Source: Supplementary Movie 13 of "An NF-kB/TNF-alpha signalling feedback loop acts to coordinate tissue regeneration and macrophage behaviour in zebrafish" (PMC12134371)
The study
The authors cut the tailfin of living, anaesthetised zebrafish larvae, film macrophages by time-lapse microscopy, and test what NF-kB and TNF-alpha signalling do in macrophage behaviour and fin regeneration.

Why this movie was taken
It is the control for a test of NF-kB inhibition within macrophages. The larva carries fms:gal4; UAS:NfsB-mCherry, so macrophages are labelled with mCherry (shown in magenta). It does not express IkBA-SR, the NF-kB-blocking transgene used in the comparison animals. The tailfin was transected posterior to the notochord; the injury is to the right. Single panel, one colour, no tracks drawn; the tissue itself is not labelled. The printed clock is in hours:minutes and runs from 00:00 to 02:13 over 34 frames (about 4 min apart if evenly spaced); the delay between cutting and the first frame is not stated. No scale bar. The main text numbers these movies differently from the supplementary legends; the legend, file order and appearance support this identification.

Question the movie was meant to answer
How do macrophages in a control larva behave over time after a tailfin injury, in position, path, speed and shape?

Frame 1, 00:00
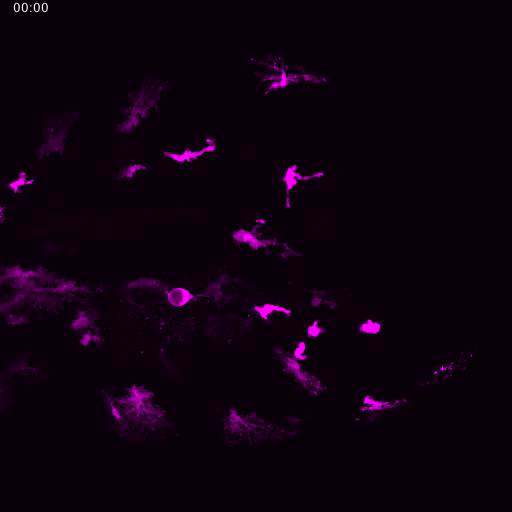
A larval zebrafish tailfin is a thin epidermal fold with mesenchyme, patrolled by macrophages that crawl through the tissue. In other wound studies, cut tissue releases calcium, hydrogen peroxide and chemokine signals; in zebrafish fin-fold wounds, macrophage recruitment needed calcium release from cell stores, whereas reactive oxygen species were needed for activation but not recruitment (PMC8032883). Macrophages gather over the following hours, clear debris and, partly through TNF-alpha, help set up regeneration. NF-kB normally enters the nucleus once its inhibitor IkBα is degraded. This control lacks the IkBA-SR block, so its macrophages show the baseline for position, path, speed and shape. NfsB should be inert without its prodrug.

Macrophages are already scattered through the stump, with several in the part nearer the injury. Without a known delay after cutting, I can't tell recruits from residents. Their shapes are mixed: some extend long processes, including one with two arms at a right angle, while a cluster nearer the cut on one side of the fin is compact or stubby, with one rounded cell farther toward the wound. One cell near the body axis is round with a bright rim and a dimmer, not empty, interior, possibly a large vacuole or phagosome with thin cytoplasm over it, or the nucleus.

The dim, broad, feathery cells are probably xanthophores, which the fms promoter also labels (PMC4596833), so not every mCherry cell should be counted as a macrophage. A single frame cannot show who is migrating.

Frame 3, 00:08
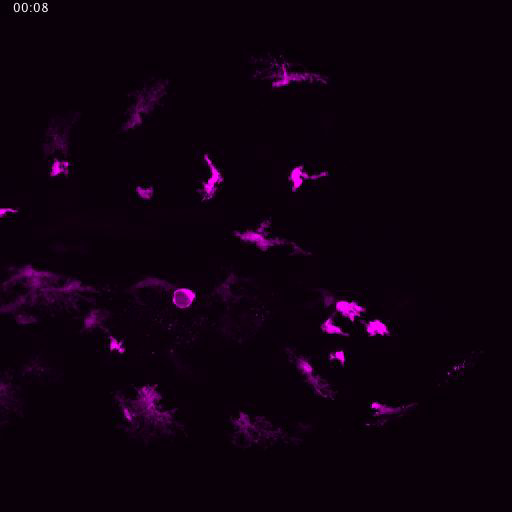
Macrophages in the fin fold are moving independently, and those on the ventral side (lower half, assuming standard orientation) gain ground toward the wound. The three cells behind the foremost one advance by more than a cell length on average in eight minutes, beyond the tissue's own shift, and now form a loose group with it, while the foremost cell hardly moves relative to the tissue. They touch or overlap partway, so I can't match each one with confidence, and one of them may gain much less than the others. The feathery cells in this half also shift woundward by less than half a compact-cell width, nearly all in the first four minutes, so some displacement is the tissue settling; their retained shapes support the xanthophore reading.

The advance fits wound-cue attraction, though eight minutes cannot establish chemotaxis. Elsewhere, one elongated macrophage shortens, then re-extends in a new direction, moving toward the body axis as well as slightly woundward. The two-armed cell withdraws its axis-facing arm but keeps the woundward one without moving its body, so protrusion alone doesn't mean travel. These changes probably reflect local actin assembly and actomyosin contraction. The round cell loses its thin process and stays round.

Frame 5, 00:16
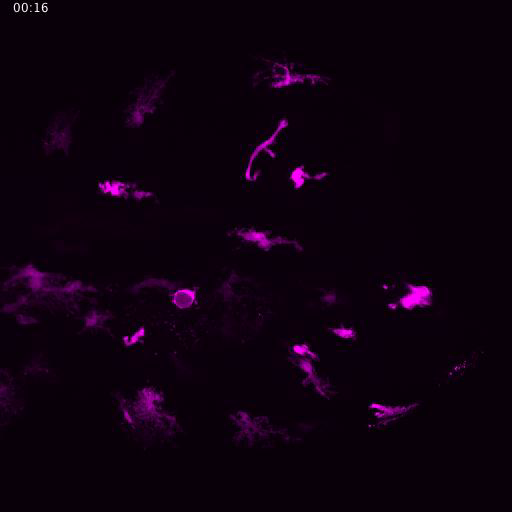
Two ventral macrophages are now clearly recruited farther toward the wound, while the group they formed is splitting up. Tracked by the shortest moves, the two front cells advance together. One rounds up and the other throws out several long processes around a compact body, then both meet as one large bright mass with small pieces behind it, perhaps thin trailing processes. Contact, overlap in depth or engulfment could each explain the mass. The two cells behind make little net headway, and one turns back toward the stump. The xanthophores barely shift, so this is migration rather than drift, and neighbours in similar surroundings respond differently.

Dorsally, the elongated macrophage contracts as it moves woundward, then stretches into a thin, branched cell pointing away from the axis, probably squeezing between tissue layers. Its two-armed neighbour stays anchored, probing. Farther toward the trunk, two macrophages converge until they touch or overlap, and a small ventral one rounds up, then elongates woundward, so these cells seem to alternate rounding and stretching as they crawl.

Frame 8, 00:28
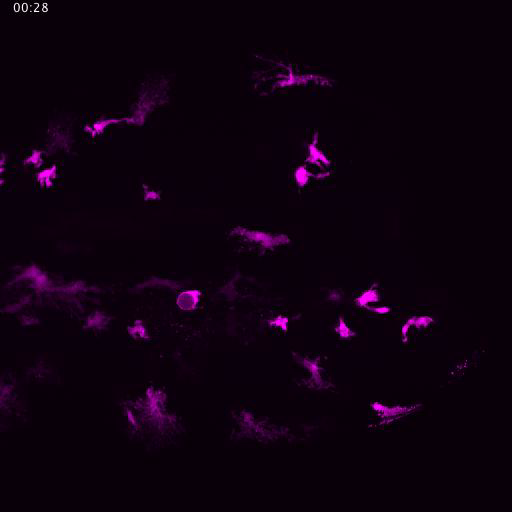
Contact between the two leading ventral macrophages is transient. Their mass splits into two intact cells, which argues against engulfment. One shifts slightly ventrally near the wound while the other turns back toward the trunk by more than a cell length. Behind them, one macrophage nears its neighbour, then reverses too, as the neighbour reshapes in place. The xanthophores hold position, so these are true reversals. Recruitment here isn't a one-way march; cells probably reorient as local cues or contacts change, though contact repulsion is only a guess.

The dorsal thin macrophage bunches up, stretches toward the axis and shortens again, ending against its anchored neighbour's woundward arm. Nearer the trunk, the converged pair separates within about four minutes, one moving quickly dorsally and then stretching beside a xanthophore. More macrophages enter from the trunk side, consistent with continuing recruitment or patrol. The round cell's mCherry gathers into a cap on one side, as if a large inclusion displaces its cytoplasm.

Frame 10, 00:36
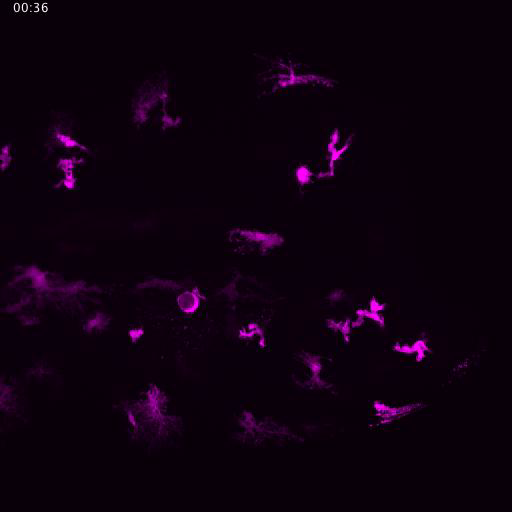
Ventral macrophages nearest the wound keep making large excursions, but gain almost no net ground. Tracked by the shortest moves, one surges woundward about a cell length, then falls back, while the other swings ventrally before turning woundward; an exchange of positions is also possible. Behind them, one steps back and returns, ending close to or touching its neighbour's trailing process, and another keeps retreating toward the trunk. With xanthophores nearly fixed, this looks like local searching around the injury, perhaps because guidance is weak or competing.

Dorsally, the mobile macrophage leaves its anchored neighbour as a thin, four-armed star, then returns more woundward and sends a process to the same arm. This could be repeated contact or overlap. A small cell moves quickly dorsally to a xanthophore, off any direct route to the wound.

The round cell's mCherry cap shifts around its unchanged interior and regrows fine processes, suggesting mobile cytoplasm around a stable inclusion.

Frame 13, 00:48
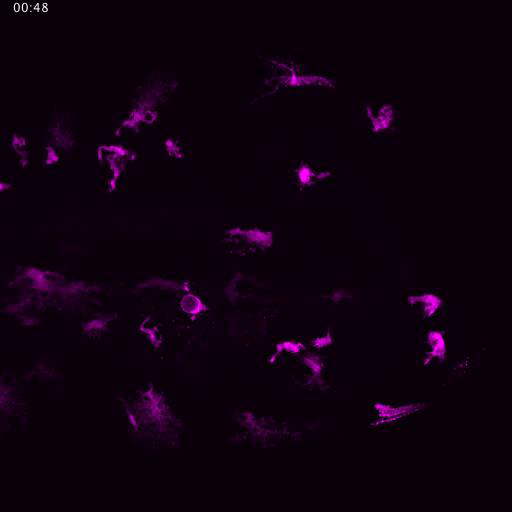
The two leading ventral macrophages now turn their searching into net progress, so the earlier lack of gain was a pause rather than a limit. One detours toward the body axis, then swings back, ending nearly two cell lengths or more closer to the wound. The other advances about one cell length and bunches into a broader shape. Such a winding path with a forward bias probably reflects cells repeatedly choosing new protrusions under a weak wound cue.

Behind them, one macrophage steps back toward the trunk, then reverses woundward and nears its neighbour, which drifts the other way.

The dorsal mobile macrophage leaves its anchored partner, travels dorsally, then follows the fin margin woundward. The partner keeps its body in place and begins to shorten its remaining arm, so their contact was temporary and neither visibly engulfed the other.

More macrophages now occupy the dorsal trunk side, and several move woundward, supporting continued recruitment, though crossings blur identities. One has a ring-shaped end, perhaps a vacuole or a folded process. The round cell remains in place as its cap and fine processes remodel.

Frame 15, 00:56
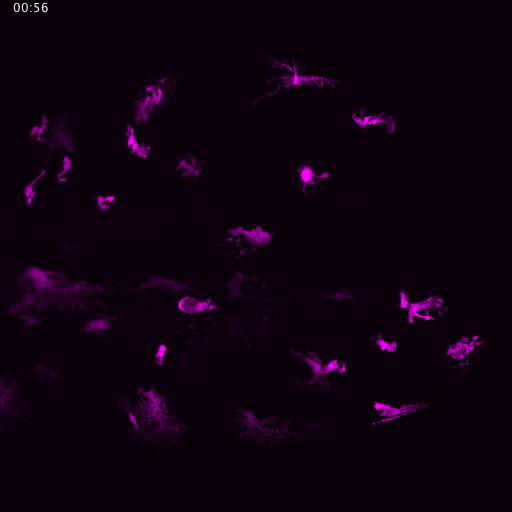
The leading ventral macrophages now diverge: one gains about a cell length toward the wound, reaching faint speckles along the fin edge that were there before it arrived. The speckles could be labelled debris it is about to clear, or the beaded process of another xanthophore; uptake isn't visible. Its partner nearer the axis stretches back toward the trunk, then pulls in and branches, gaining almost nothing.

Behind them, two macrophages bunch beside the dim branched cell and separate within four minutes. One probably darts more than two cell lengths woundward, giving a new small cell between groups, though the close contact leaves its identity uncertain. Such bursts suggest stop-and-go migration.

The dorsal margin cell backs off, then flattens along the fin, while its anchored partner holds position. Toward the trunk, a large T-shaped cell seen at the start of this interval was probably two cells, since two now lie apart; the cell entering at the trunk edge moves woundward.

The round cell sends a broad protrusion woundward and becomes oval, so its inclusion or vacuole is deformable.

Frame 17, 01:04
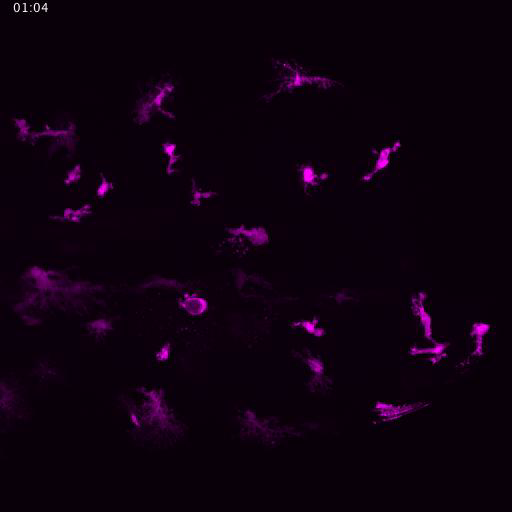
The small ventral macrophage from the last note confirms stop-and-go migration: it darts woundward about two of its own lengths in four minutes, then stops, broadens and extends a process back toward the trunk. The neighbour nearer the axis turns and stretches ventrally to reach it, by contact or overlap. The foremost cell edges dorsally and woundward, drawing out a tail toward the speckles, which persist, so clearance remains unproven.

The macrophage beside the dim branched cell leaves it for the axis, while dorsally the margin cell drops toward the axis, then elongates, gaining little woundward ground. Such detours fit searching as well as wound attraction. A small ventral cell flicks out two arms and retracts them without net travel, whereas two cells on the dorsal trunk side do gain ground woundward.

The round cell withdraws its protrusion and rounds up again. It shifts little more than the tissue around it, so it is remodelling in place rather than crawling; the protrusion did not pull its body forward.

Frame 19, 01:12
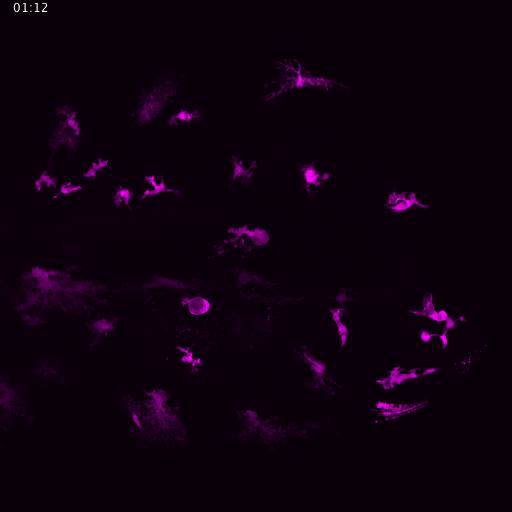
The ventral macrophages nearest the wound give up ground: being at the front doesn't commit a cell to stay. The long cells contract into three compact ones, one lying beside or over the speckles. By the shortest moves, that cell retreats more than a cell length trunkward within four minutes and stretches out, while the other two join in a lobed cluster with a thin bridge, by contact or overlap; an exchange among the three is almost as likely. The speckles remain after this visit, so complete clearance did not occur; partial uptake can't be excluded. Xanthophores hold still, ruling out tissue recoil.

Recruitment continues behind them. The macrophage nearer the axis advances about a cell length and stretches across the fin, and a small ventral cell also gains ground. Dorsally, the margin cell drops toward the axis, then turns woundward; its anchored partner stays put, though its woundward arm has shrunk to a stub. Nearer the trunk, a macrophage leaves a dim xanthophore that keeps its place, supporting two distinct cell types.

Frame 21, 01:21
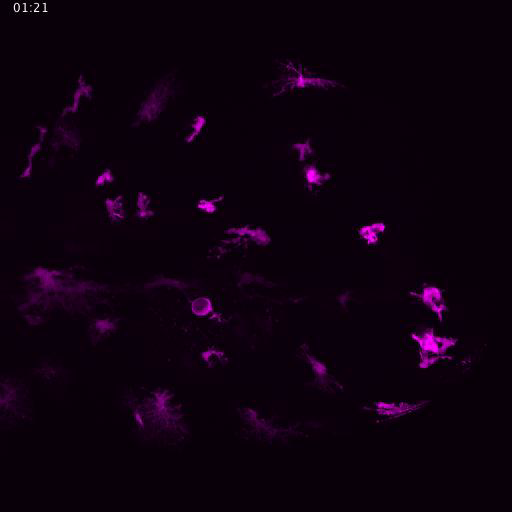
Ventral macrophages are regathering near the wound, so their earlier retreat was temporary. By the shortest moves, the cell stretched behind the front advances woundward and ventrally, then disappears into a many-armed mass beside the front group. That mass probably holds three cells touching or overlapping. One of them first reached out almost to the speckles, then pulled back; the speckles remain, so clearance is still unproven. The cell nearer the axis draws in a long trunkward process as it shifts woundward and bunches into a ring around a dark space, which could be a vacuole or folded processes.

Dorsally, the formerly mobile margin cell balls up and heads toward the axis and trunk. Meanwhile another macrophage moves woundward, mostly in the second four minutes, and stops beside the anchored cell, which still doesn't move. Another macrophage behind it also advances, yet two nearest the trunk stretch largely across the fin. Attraction is therefore uneven, even with the xanthophores holding still.

The round cell's process now lies woundward instead of trunkward, suggesting that its polarity switches.

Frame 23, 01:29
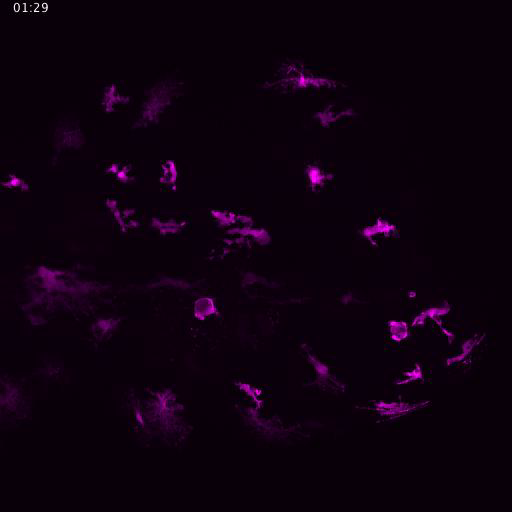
At least one macrophage near the wound rounds up around a large interior that is dimmer than its rim, resembling the round cell near the axis. Within four minutes the front groups break apart, revealing a near-spherical cell with an mCherry cap; four minutes later it has a more even, angular rim and has barely moved. An engulfed corpse or a fluid-filled vacuole could displace its cytoplasm; the interior is not empty of signal, which could be thin cytoplasm around the compartment or labelled content. Swelling before death is also possible; no uptake is visible. It may be the earlier ring-shaped cell, but contact hides its identity. A tiny ring nearby could be a shed fragment.

The separation supports a multicellular contact cluster. One member reaches the speckles and stretches along the fin edge over them, while an elongated cell, first lying trunkward, surges back woundward.

Dorsally, one macrophage leaves its anchored neighbour for the margin, then pauses; another drops toward the axis and trunk. A small ventral cell moves quickly ventrally and woundward, then slows beside a stationary xanthophore. Searching continues alongside recruitment.

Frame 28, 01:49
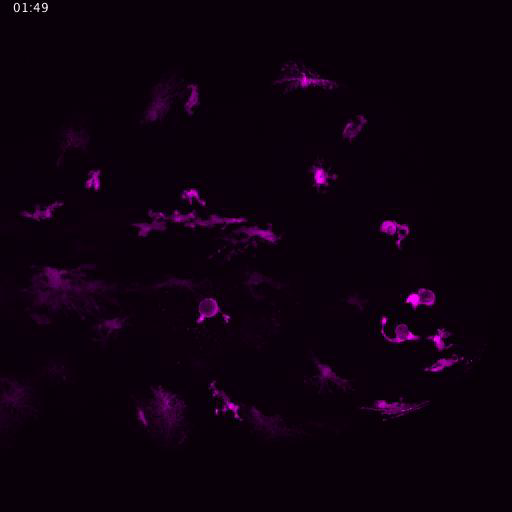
Macrophages at the wound are increasingly taking on a vacuolated form: two more become round-bodied around a large, dimmer interior. The elongated front cell bunches into a star, then within four minutes becomes a capped sphere. The cell on its dorsal side first shows a ring, folds into lobes, and ends as a sphere beside a smaller ring. Large phagosomes holding corpses, or fluid-filled macropinosomes, could explain this, but no meal is seen going in, and the signal left inside the spheres cannot tell overlying cytoplasm from labelled cargo.

The first vacuolated cell keeps its sphere while growing and remodelling arms, ending with a long curved process toward the trunk. That activity weakens my suggestion of swelling before death. Its sphere finally looks smaller, perhaps from shrinkage or a tilt in depth.

The front cell covers the tiny ring's site, but a similar ring-ended knob appears there later, so uptake is unproven. Ventrally, another macrophage joins the margin cell, then two separate and step back from the edge; faint speckles remain.

Toward the trunk, two dorsal macrophages meet and part, one darting past a stationary xanthophore, while others line up along the axis.

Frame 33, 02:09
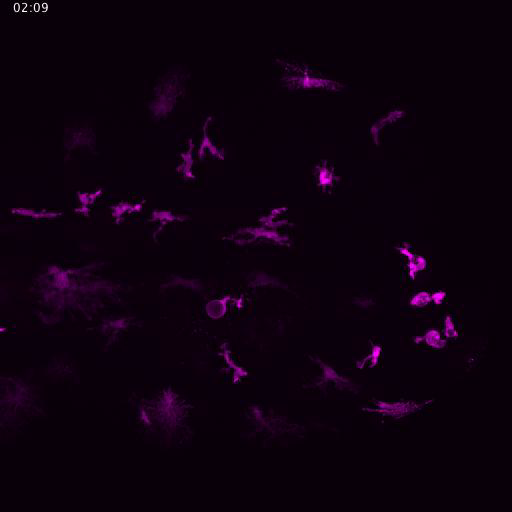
Vacuolation is not an end state: the three rounded macrophages near the wound keep crawling and lose their smooth outlines. The middle one stretches a long arm woundward, re-rounds and briefly seems bridged to its ventral neighbour; both then look mottled, with several smaller dark spaces. In immune cells, large macropinosomes shrink and break into smaller vesicles as they mature (PMC9630563), which could explain this, as could similar changes in phagosomes, though rotation or folding could too. A small bright piece beside the middle cell could be a lobe or fragment.

By the shortest moves, one macrophage dashes to the fin edge just dorsal to the speckles, stays about eight minutes, then returns; the speckles remain, fainter than at the start. Another retreats several cell lengths, reaches the branched xanthophore, then turns dorsally and partly woundward, so leaving the wound is reversible.

Dorsally, the margin cell gains about a cell length while its anchored partner, now with only short spikes, holds. Along the axis, the crowded macrophages spread apart; one probably joins the branched cell ahead. The round cell regrows its process on the woundward side but moves only as far as the tissue around it.

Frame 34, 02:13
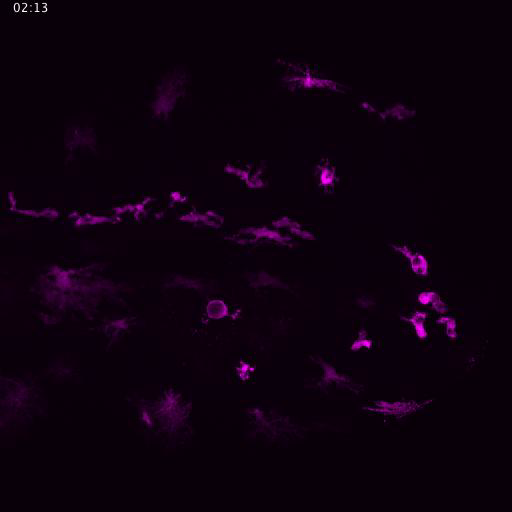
The control macrophages end the movie still searching and reshaping. At the wound, one vacuolated cell loses its sphere and becomes a forked, club-shaped body slightly trunkward and dorsal, assuming the nearest match is right. The one nearest the axis rounds into an oval with at least two dark spaces and a trailing process. This supports reversible vacuolation, perhaps by compartments dividing or emptying, though folding or rotation could contribute. The piece beside the middle cell now lies against it as a dimmer lobe, still either part of it or a neighbour. The speckles persist, though at only about a third of their early brightness; dim xanthophores have faded to roughly half, so bleaching explains much of that and clearance remains unshown.

Behind them, a ventral cell contracts into a crescent as it backs trunkward, while along the axis one macrophage gains about a cell length. One of the dorsal pair probably darts woundward; the other may have balled up near the axis. The anchored cell and xanthophores stay put.

Overall, this control shows woundward recruitment through winding, stop-and-go, reversible movement, with shape varying widely between and within cells.

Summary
Macrophages in this injured control fin crawl toward the wound while repeatedly stopping, reversing and changing shape. In other zebrafish fin wounds, calcium release is needed to recruit macrophages, whereas reactive oxygen species are needed for their activation but not their recruitment (PMC8032883); no such signal is labelled here. Ventral macrophages advanced at 00:08–00:16, reversed by 00:28, gained ground again by 00:48 and reached the speckles near the wound edge around 00:56. They fell back at 01:12 and regathered by 01:21. From 01:29 several rounded up around a large, dimmer interior, then elongated or became mottled by 02:13. Dorsal trunk-side macrophages roughly doubled, from about four to seven or eight by 01:08, then stayed near that number and by the end lay in a row along the axis.

The dim, feathery cells, probably xanthophores, mostly kept their shapes but shifted woundward by about one to two compact-cell widths over the whole movie, a sizeable part of it in the first four minutes. That drift is too small to explain the leading macrophages' advance. It fully accounts for the round cell's displacement, so that cell remodels its processes without crawling.

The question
Partly answered. *Position*: macrophages accumulate near the wound, from one near the front at 00:00 to about five or six at 02:13; the mCherry-labelled area there rises about fourfold by 01:21 and then levels off. *Path*: winding and reversible, with an overall forward bias ventrally (00:28, 00:48, 01:12, 01:21). *Speed*: stop-and-go, with bursts of about two cell lengths in four minutes (01:04), while one dorsal cell stays anchored throughout and withdraws both its arms. *Shape*: compact, stretched, branched and vacuolated forms interconvert (01:04, 01:29, 02:13). Without a scale bar, the time since cutting or reliable identities through contacts, true speeds and recruitment rates remain unmeasured. One control larva says nothing about the effect of NF-kB inhibition.

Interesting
1. Macrophages near the wound become vacuolated (01:29–01:49), and at least some later lose the single large space. This could be digestion of corpses or macropinocytosis; the spheres' interiors keep some signal, so their contents can't be called unlabelled. I am confident of the shape change, unsure of its cause. The speckles fade to about a third while xanthophores fade to about half, which does not establish clearance. Labelled epithelial or apoptotic cells, plus dextran and an acidification dye, would separate these.

2. Trunk-side macrophages line up along the axis (01:29–02:13). They may follow a tissue boundary, a vessel or matrix as a route to the wound. Another injured control in this study also has macrophages strung along the trunk margin, and a few sit in line there in an uninjured larva, so the alignment need not be a wound response. The alignment is clear, the route a guess. Labelling vessels, muscle and collagen, with matched tracking in an uninjured fin, would test it.

3. The round cell keeps a large, dimmer interior throughout, remodelling its processes while moving about as much as nearby xanthophores. It could be a macrophage held in place by a large meal, or another fms-expressing cell type. Identity is uncertain. A second macrophage marker (mpeg1), membrane and nuclear labels, and tracking relative to the tissue would help.

